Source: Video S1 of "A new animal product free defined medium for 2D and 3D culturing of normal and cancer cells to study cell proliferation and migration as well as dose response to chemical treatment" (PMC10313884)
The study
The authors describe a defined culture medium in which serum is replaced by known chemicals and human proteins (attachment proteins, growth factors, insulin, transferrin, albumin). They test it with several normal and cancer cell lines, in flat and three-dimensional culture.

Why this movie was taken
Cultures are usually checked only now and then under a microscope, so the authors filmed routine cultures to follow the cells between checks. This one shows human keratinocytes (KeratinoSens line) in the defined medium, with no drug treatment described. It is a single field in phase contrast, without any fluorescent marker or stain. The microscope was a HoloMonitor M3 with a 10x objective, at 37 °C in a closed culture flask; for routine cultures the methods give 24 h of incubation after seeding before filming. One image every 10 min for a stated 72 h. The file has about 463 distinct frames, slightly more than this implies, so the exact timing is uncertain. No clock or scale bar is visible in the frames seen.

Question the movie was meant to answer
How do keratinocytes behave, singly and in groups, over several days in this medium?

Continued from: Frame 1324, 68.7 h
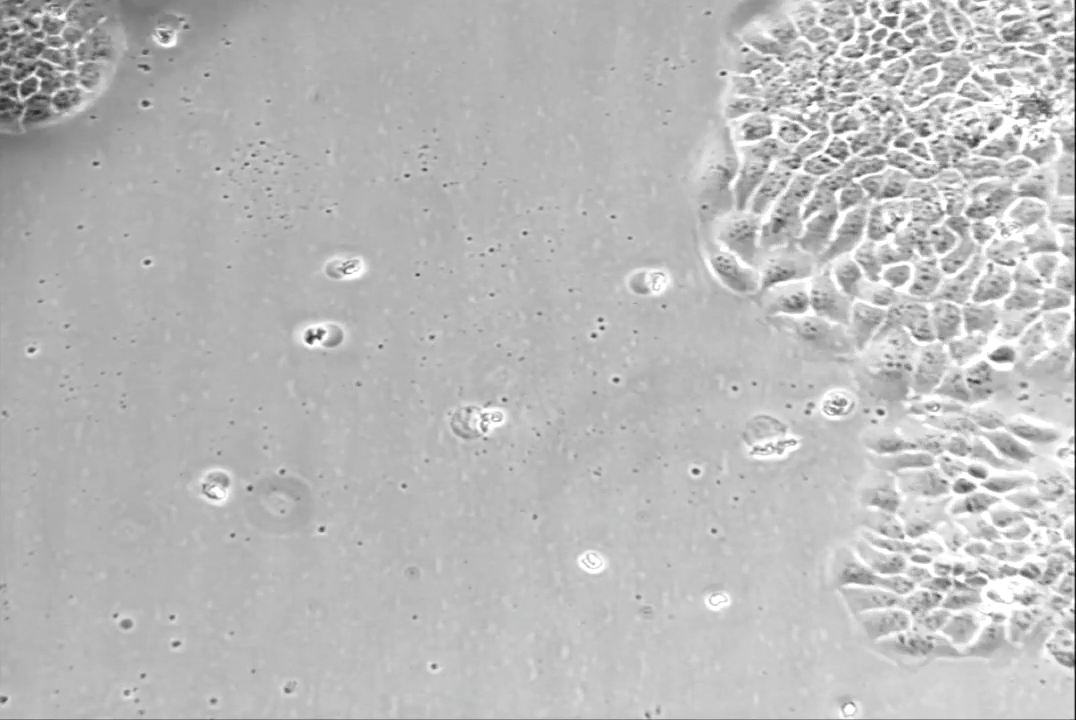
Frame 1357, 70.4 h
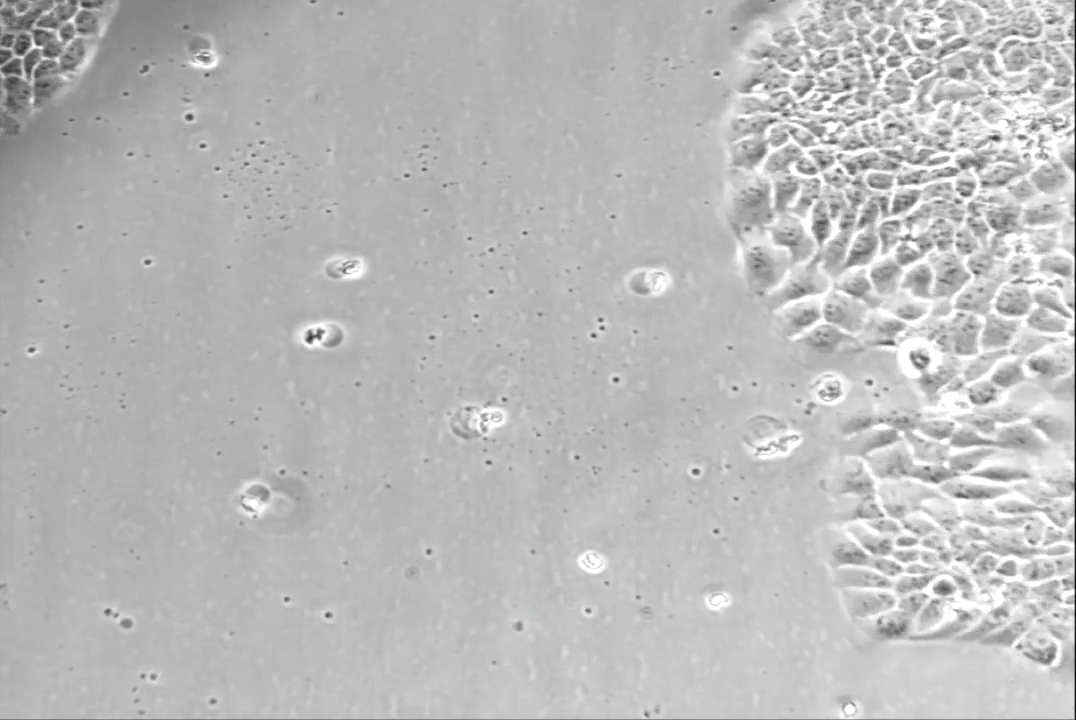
The contact between the two sheets is not maturing into a seamless junction: the large epithelium's broad edge cell loses its hold there. That cell throws out a thin curved flap at 69.3–69.6 h, then retracts it, becomes angular and bright at 70.1 h and is round and haloed by 70.4 h. Rounding this fast, starting from a stretched edge cell, favours adhesion release and contraction, though mitotic entry or early death remains possible. Its retreat reopens a notch beside the seam, where the flattened body has become a bright clump, probably squeezed between the sheets or dying.

The large sheet's left margin withdraws roughly one cell width, while interior cells crowd into narrow rows. The lower sheet edges left but pulls its bottom margin up; its granular cluster shrinks as a rounded cell stands out beside it.

The left island contracts, its curved edge becoming straight by 70.4 h, so its advance was again temporary. Two isolated cells drift rightward while most stay fixed, consistent with weak attachment.

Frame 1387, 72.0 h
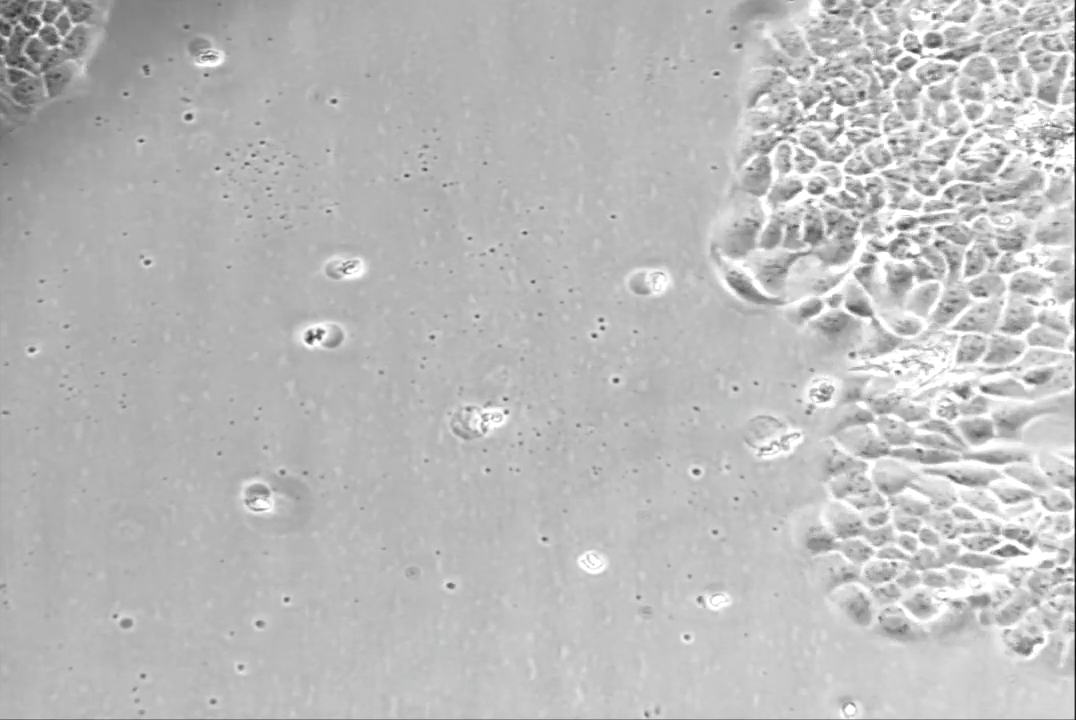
The rounded cell at the seam most probably dies rather than divides. It stays haloed until about 71.2 h, beside the earlier bright clump, then becomes a bubbling, granular mass by 71.5 h and a ragged patch along the contact by 72.0 h, with no clear daughters. This fits blebbing and fragmentation, which favours early death over simple retraction; the clump probably contributes to the patch. To its right, large-sheet cells reach the lower sheet with little visible gap, so joining may be proceeding around the debris.

Deeper in the lower sheet, a different fate follows similar rounding: the dark round cell near the granular cluster becomes two dark bodies on either side of a bright cleft at 70.9–71.1 h, and then flat cells in a row by 71.5 h, most likely a division. Death and proliferation therefore go on side by side.

The large epithelium's lower-left corner contracts, then pushes out: an edge cell rounds up at 70.7–71.0 h, and by 71.5 h a crescent-shaped cell lines a curved thin fringe. Narrow, dark cells behind it converge on bright strands, suggesting directed tension. A margin cell haloed at 71.2 h loses its rounding by 72.0 h; division is unproven.

The lower sheet extends leftward, its straight lower margin becoming lobed. The left island withdraws slightly further, while most isolated cells stay fixed.

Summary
KeratinoSens keratinocytes in this medium behave mainly as cohesive, motile epithelial islands that both divide and fuse. They start as singles, pairs and small groups (0.0 h). Two single cells clearly divide (9.4 and 10.0 h), and another most likely does so at 3.7 h; their daughters stay together as pairs. Several small groups then double in place. Islands also capture neighbours (5.3, 9.4 and 21.5 h) and fuse (24–34 h, 38–39 h, 49–52 h). New seams usually closed within one to a few hours, probably as cadherin junctions zip together and cortical tension rounds the outline. Whole sheets migrated past fixed single cells and repeatedly changed direction (upward at 43.3 h, left and downward by 63.6 h, lower right by 67 h). Lamellipodial fringes marked many advancing edges, and taut or stretched borders marked many rears. Division went on inside and at the edge of sheets (41.1, 46.3 and 57.2 h, and most likely 70.9 h). Sheets also shed compact cells, several of which stayed behind and ballooned. By 72.0 h two large cobblestone sheets were pressed together around debris from a probably dying cell, with apparent contact beside it but no proven seamless junction.

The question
The movie answers this fairly well for groups: they adhere, migrate collectively, fuse and remain cobblestone epithelium for three days (0.0, 35.5, 43.3 and 72.0 h). Early single cells changed shape and several divided; sisters did not scatter but turned around each other, and one sister pair crawled quickly before joining a group (16–22 h). Cells still alone later were mostly compact, immobile or ballooned (58.8 and 72.0 h), with occasional passive drift. That late population is biased, because healthy singles become pairs or join islands while islands shed weak cells. Proliferation is therefore seen, not only inferred: one pair reached four cells by about 14 h and showed rounded cells again at 22.8–23.7 h. Cells covered about 5% of the field at the start and 27% at the end, but this is not a growth rate, since islands cross the field edges and spread. One field without a serum control cannot show whether the medium causes any of this.

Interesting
1. Late isolated cells often carry large, clear bulges while most grouped cells look healthy. Junctional contact may support survival, or islands may discard dying cells. The association is clear here, the cause unknown. Test by seeding true single cells and clusters with a death dye, with and without E-cadherin blocking, and tracking each cell's origin.

2. Sheets reverse direction every few hours without an evident cue. Leading-edge polarity may be unstable in these defined adhesion proteins and growth factors; in oral keratinocytes, EGF receptor signalling controls both motility and proliferation (PMC10392064). The reversals are clear; the mechanism is a guess. Test with Rac activity reporters and traction force microscopy, varying matrix protein and EGF-pathway signalling.

3. The merged sheet kept small, crowded cells beside broad, thin ones, with bright cells bunching transiently along the boundary (40.2–41.2 and 46.0–46.4 h). It may be a mechanical boundary inherited from fusion. I am moderately sure of the pattern, unsure of its origin. Test by fusing differently labelled islands and imaging myosin, YAP and junctional tension by laser ablation.

